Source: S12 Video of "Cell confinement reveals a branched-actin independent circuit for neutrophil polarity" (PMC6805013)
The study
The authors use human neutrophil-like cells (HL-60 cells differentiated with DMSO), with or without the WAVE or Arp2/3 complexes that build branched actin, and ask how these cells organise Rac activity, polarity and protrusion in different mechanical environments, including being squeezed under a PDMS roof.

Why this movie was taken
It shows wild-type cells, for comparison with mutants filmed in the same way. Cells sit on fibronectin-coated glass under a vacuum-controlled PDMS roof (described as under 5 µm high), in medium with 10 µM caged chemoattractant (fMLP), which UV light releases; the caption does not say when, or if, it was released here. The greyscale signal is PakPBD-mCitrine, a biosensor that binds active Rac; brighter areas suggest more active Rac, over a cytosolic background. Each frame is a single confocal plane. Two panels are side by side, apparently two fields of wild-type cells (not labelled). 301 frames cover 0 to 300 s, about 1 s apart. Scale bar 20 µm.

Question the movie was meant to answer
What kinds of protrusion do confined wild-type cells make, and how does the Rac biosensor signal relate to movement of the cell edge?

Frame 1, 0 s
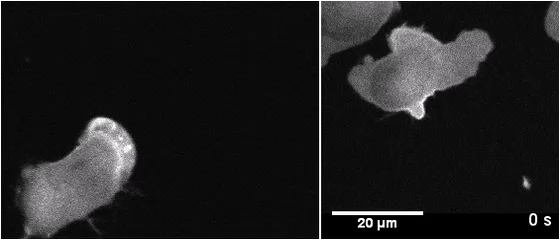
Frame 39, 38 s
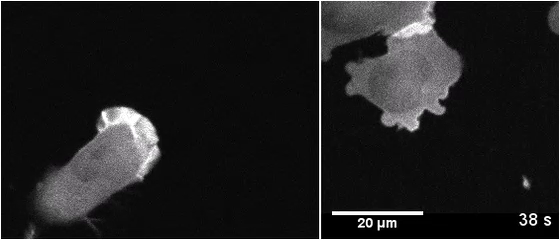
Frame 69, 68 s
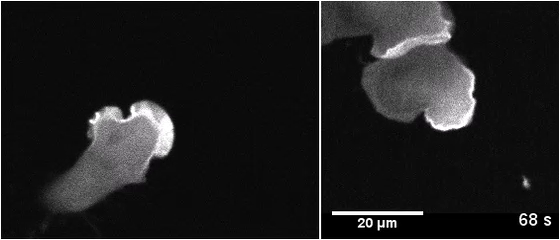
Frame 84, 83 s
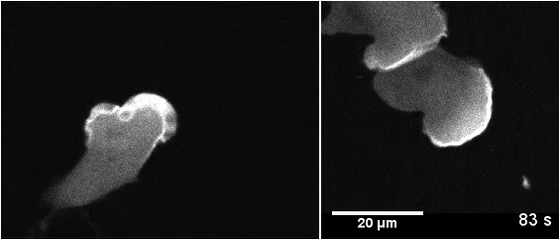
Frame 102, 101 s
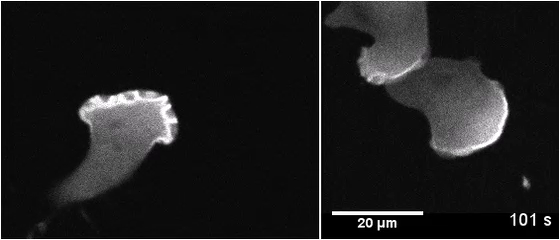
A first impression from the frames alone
Cell alternates between a knobbly state without a dominant Rac front and a smooth, polarised state. Seen: rimless knobs cover much of the perimeter until about 51 s. They smooth away within about 15 s as one Rac-rimmed lobe takes over. Once that rim has faded (about 163-182 s), knobs return at the lobe, tail and lower margin, and they are lost again as the second front forms after about 247 s. Knobs and a dominant front thus exclude each other twice in one cell, including at sites far from the front. Inference: a global variable may link the two states, such as membrane tension, cortical contractility or a limited actin pool that a large Rac front draws on. The notes treat the knobs as isolated possible blebs, not as a reversible state of the whole cell.

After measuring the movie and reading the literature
Squeezed neutrophil smooths when one front dominates
One squeezed white blood cell lost most of its small surface knobs as a single active-Rac front took over, but in the second of its two cycles the knobs were few, late and gone before the next front rose, so the two states do not strictly exclude each other.

A neutrophil crawling under a low roof must decide where its front is. The first reader proposed that the right-panel cell switches as a whole between a knobbly state with no front and a smooth state with one, twice. Of those two episodes, one holds up clearly.

The tests that would show a cause (tension, actin and myosin probes, contractility block, many isolated cells) cannot be run here. The main test that could be run went against the strong claim: after 65 s, far-edge tips do not follow front strength (rho -0.04), and far-edge concavity runs the other way (+0.42).

The first switch is real. I segmented the cell in every frame and counted convex tips away from its neighbour. Tips fall from 7.7 to 1.8 while the Rac rim doubles from 0.99 to 2.00 of the body. Knobs far from the new front go too. Both changes are half done between 51 and 65 s; which comes first is unresolved.

The second is weak. The front fades at about 168 s, but the cell stays smooth for 20-25 s. A few small bumps then appear at the tail and lower margin and have largely gone before the second front rises at about 237 s. Some tips return at the end despite a front.

Elsewhere, two of three further cells agree. A wild-type cell in S6 smooths as its front forms (rho -0.74), though its later roughness is at the old front, not the far edge; its companion shows no relation. A WAVE-null cell in S10 becomes knobbly as its front dies, so in that cell WAVE-driven actin is not the link; yet it also carries many tips at 150-165 s with a strong front. In all, three of four cells show an inverse relation at some time.

Other drivers remain. Both fronts here arise opposite a pressing neighbour, and an uncaging pulse probably sets the timing in S6. That the knobs are blebs is an inference.

The paper says confined wild-type cells occasionally form transient blebs, citing this movie. Figs 5, 6 and S5 do not plot roughness against Rac; S3 and S4 Figs were not viewed. The nearest work opened, PMC13279283, links Rac fronts, tension, Rho and blebbing across the same cell type by optogenetics; PMC3989058 reviews the bleb-lamellipod balance. What is left is a modest unperturbed example and a test: in isolated confined cells, does roughness track the front, and does ROCK inhibition abolish it?

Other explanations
1. Neighbour contact. The neighbour presses on this cell at about 5-150 s and 215-287 s. Both fronts (2 of 2) form away from contact; the first is half gone at 168 s, about 15-20 s after contact ends; episode-2 tips decline as contact returns. Against: knobs persisted for about 40 s of first contact, and the S6 lower cell polarised by 40 s, before touching its neighbour. About 30% as an important trigger here.
2. Chemoattractant pulse and adaptation. Fig 5B/C shows wild-type polarity rising then falling over about 200 s after uncaging; likely explains S6. Against here: UV timing is unstated and the neighbour is already polarised while this cell is knobbly. About 25% as contributor.
3. Knobs absorbed by, or becoming, the front. Partly true: a lower-right knob at 47-51 s becomes the first lobe and a lower-right bump brightens at 231-240 s before the second front. Left and lower-left knobs, away from the front, also vanish in episode 1.
4. Roof height or focus change. Area is constant and the neighbour does not switch with this cell; under 10%.
5. Actin pool drained by a branched-actin front. In 1 WAVE-null cell (S10) the relation appears without WAVE-driven actin; other actin is untested.
6. One-off slow trend in the first 65 s, with episode 2 unrelated: about 40%.

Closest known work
PMC13279283 (opened, keyword passages; nearest): De Belly et al. 2026, neutrophil-like HL-60 cells. Local Rac protrusion raises membrane tension and activates Rho at the far side; local Rho activation gives blebbing and Rac at the opposite side. Same cell type and long-range coupling. Differs: optogenetic; no spontaneous knobby/smooth change in the passages read.
PMC6805013 (source, opened): occasional blebs in this movie; protrusion form switched by roof height in WAVE-null cells.
PMC3989058 (opened, keyword passages): more actin polymerisation favours lamellipodia, less favours blebs; rapid switching between them.
Abstracts only, not opened: PMC4900667 (tension limits neutrophil fronts), PMC7007555 and PMC5051935 (pressure or confinement favours Dictyostelium blebs), PMC4328143 (contractility-triggered polarised state), PMC4802415 (bistable Rac/Rho).
Left as new: only that unperturbed loss or gain of a front can go with a change in roughness of much of the outline, in 3 of 4 cells and incompletely.

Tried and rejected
Opening-based knob area was contaminated by the neighbour's edge; replaced by tip counts and curvature with contact excluded. First S6 segmentation merged both cells; redone, with approximate px/um and the upper cell partly masked by the label.
Strict exclusion rejected: after 65 s far-edge tips do not track the front.
'Smoothing leads the front' dropped: the 51 s vs 63 s half-times suggest it in episode 1, but tips are half gone only at 65 s, the far zone moves with the front, and the lag scan is flat (rho -0.41 to -0.55 from front 40 s earlier to zero lag) and weaker when the front is later (-0.28 at +20 s).
Front rise causing the second smoothing rejected: tips fall first. Chamber-wide change rejected: the neighbour does not switch.
In S10 the cell reaches the top edge near the end and tail fibres add tips, so its values are indicative. Display saturation of the front was not separately quantified. Search 34 found no direct match for actin-network competition.

